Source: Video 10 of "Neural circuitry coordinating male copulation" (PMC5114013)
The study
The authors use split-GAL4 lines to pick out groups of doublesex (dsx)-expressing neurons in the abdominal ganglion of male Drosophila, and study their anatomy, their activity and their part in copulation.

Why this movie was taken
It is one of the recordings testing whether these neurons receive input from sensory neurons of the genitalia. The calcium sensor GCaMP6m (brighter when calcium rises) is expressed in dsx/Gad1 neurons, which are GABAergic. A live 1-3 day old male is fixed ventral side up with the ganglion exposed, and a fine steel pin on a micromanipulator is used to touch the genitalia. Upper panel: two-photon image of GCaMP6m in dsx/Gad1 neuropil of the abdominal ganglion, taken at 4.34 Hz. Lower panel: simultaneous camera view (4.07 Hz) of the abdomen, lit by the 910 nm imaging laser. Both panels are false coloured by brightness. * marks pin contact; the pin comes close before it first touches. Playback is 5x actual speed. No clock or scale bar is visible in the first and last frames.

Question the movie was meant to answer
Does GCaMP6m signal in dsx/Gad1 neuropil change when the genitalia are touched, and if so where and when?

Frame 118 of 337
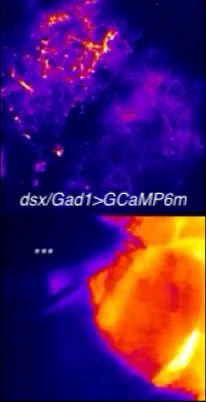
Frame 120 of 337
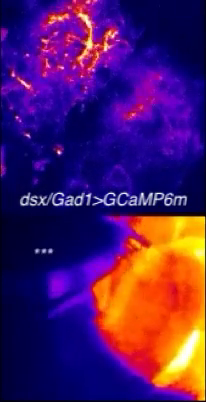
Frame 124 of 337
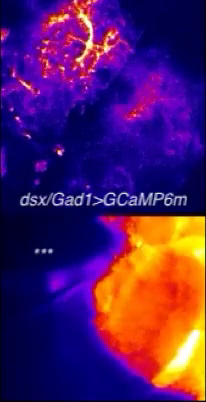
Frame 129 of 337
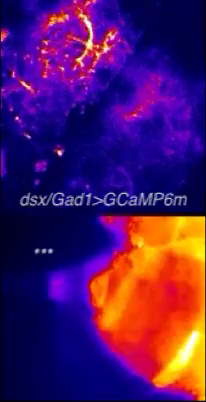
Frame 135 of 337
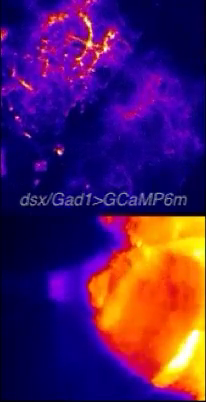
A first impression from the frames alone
The most touch-responsive neurite is almost invisible at rest, while processes bright at rest change much less. Frames: the thick curved neurite is hardly visible before touch, becomes one of the brightest structures at 120-125 and again at 248-253, then sinks back into the haze. The oblique branch, bright at rest, brightens only modestly, and most far-edge beads do not brighten. Inference: the line may contain a touch-recruited cell type or tract with low resting calcium alongside tonically active or sensor-rich cells with little touch input. Alternatively, input may reach only some branches of one cell. A colour scale near its upper limit could hide rises in already bright branches.

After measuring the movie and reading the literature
Touch lights a fibre barely visible at rest
At both genital touches in this one male fly, a curved nerve fibre that barely stands out at rest became one of the brightest structures in view while a neighbouring branch that is bright at rest changed several-fold less; the paper already states and maps that only parts of this tissue respond.

What cannot be settled comes first. There is no red reference, no single-cell label, no raw data and no second animal of this genotype. The movie therefore cannot say whether two processes belong to different cells, or why one is bright at rest.

What is seen is one contrast. At 2 of 2 genital touches in 1 animal, a curved fibre that barely rises above the haze at rest becomes one of the brightest things in view. In brightness-based display units it goes from 61 to 199 and from 60 to 184. The oblique branch beside it goes from 131 to 147 and from 120 to 146. Outlines drawn on either touch hold on the other. In a window without touch nothing changes.

My first colour inversion fits badly in these bright structures. I repeated the measurement from brightness alone, and from plain colour sums without inversion; both keep the contrast. An unknown black level leaves a 7-10 fold difference in fractional change at touch 2. The display ceiling does not explain it. Focus does shift somewhat: the branch loses sharpness at touch 1. At touch 2 its sharpness is normal while the fibre is bright, and the glow fades long after the pin has left. A calcium rise is the best reading.

The wider claim, that processes bright at rest change much less, does not hold. Of 4 objects bright at rest in this half, 3 change little and 1 doubles, mostly where the fibre crosses it. Across pixels, resting brightness does not predict a smaller response. An edge blob rises even more in fractional terms. Beads at the edge show no clear response.

The dsx/vGlut movie shows strands faint at rest that light up with touch, but in another cell population, so it is not a repeat.

The paper already states that only a subset of neurons responded, and Figure 7g, apparently this field mirrored, shows the bright branch without response and red areas beside it. Its model also draws these neurons as a mixed population. It suggests regional stimulation as the reason. The one thing left over is a description: this particular fibre is nearly hidden at rest. A quiet, touch-recruited cell type is possible but untested; branches of one cell, more sensor, or more tissue in the focal plane would look the same. Searches were limited and found no paper on this fibre.

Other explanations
1. Focus shift alone brings the neurite into view: about 7%. For: abdomen moves; branch sharpness falls 164 to 113 at touch 1 and bead sharpness 285 to 125 at frame 246. Against: at touch 2 branch sharpness is back (144 against 146) while the neurite is at its brightest; slow decay after pin withdrawal; faint neurite present at rest. Out-of-plane movement was judged only from sharpness.
2. Display ceiling hides an equal branch rise: under 5%. By luma no branch pixel is near the ceiling; never-saturated branch pixels rise 15-26 units at 10-20 px distance. It may hide part of the rise of one small streak by colour (52% of pixels near ceiling at peak), though luma shows none.
3. Black-level clipping inflates percentages: likely to some degree; changes size, not ranking.
4. Different branches or compartments of one cell: about 25%, not separable here.
5. Separate cells, one quiet and recruited, one tonically active: about 12%. Sensor amount, thickness in the plane or depth explain resting brightness as well.
6. Small branch rise is partly overlap from the neurite: possible; branch pixels within 5 px rise 30-36 units (7 px only), but farther bins are not consistent (5-10 px: 11 and 31; 20-40 px: 44 and -11).

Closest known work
Nearest, opened: PMC5114013, the source (passages and figures). Same: selective response, bright branch without response in Figure 7g, heterogeneous population proposed. What is left as new: only the description that one curved neurite is nearly hidden at rest, and its numbers against the branch.
PMC9007984 (opened at passages): male genital mechanosensory neurons and copulation duration; cites 8 dsx/GABA ventral-cord neurons affecting copulation persistence; no calcium imaging in the passages found.
PMC7414864 (opened at passages): GCaMP6m in touch neurons of the ventral cord, and GABAergic dsx neurons inhibiting them in females; different cells, sex and stimulus.
PMC7752136 and PMC12636603 (search openings only): leg proprioceptive cell types; male connectome with doublesex annotation.

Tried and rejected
General inverse rule between resting brightness and response: rejected (Spearman +0.06; 1 of 4 bright objects doubles). 'Most responsive structure' in fractional terms: rejected, the edge blob rises more. Ceiling as the cause: rejected. In-plane drift: rejected. Whole-panel brightening: background +6% and +3%. Fit of a lower region to its resting pattern: not used, as a fading label overlaps it. Automatic detection of * found nothing, so marks were read by eye. Side finding, unexplained: the neurite is 10.9 units (13 resting SDs) higher in frames 61-80, with the pin near but before the marked contact.

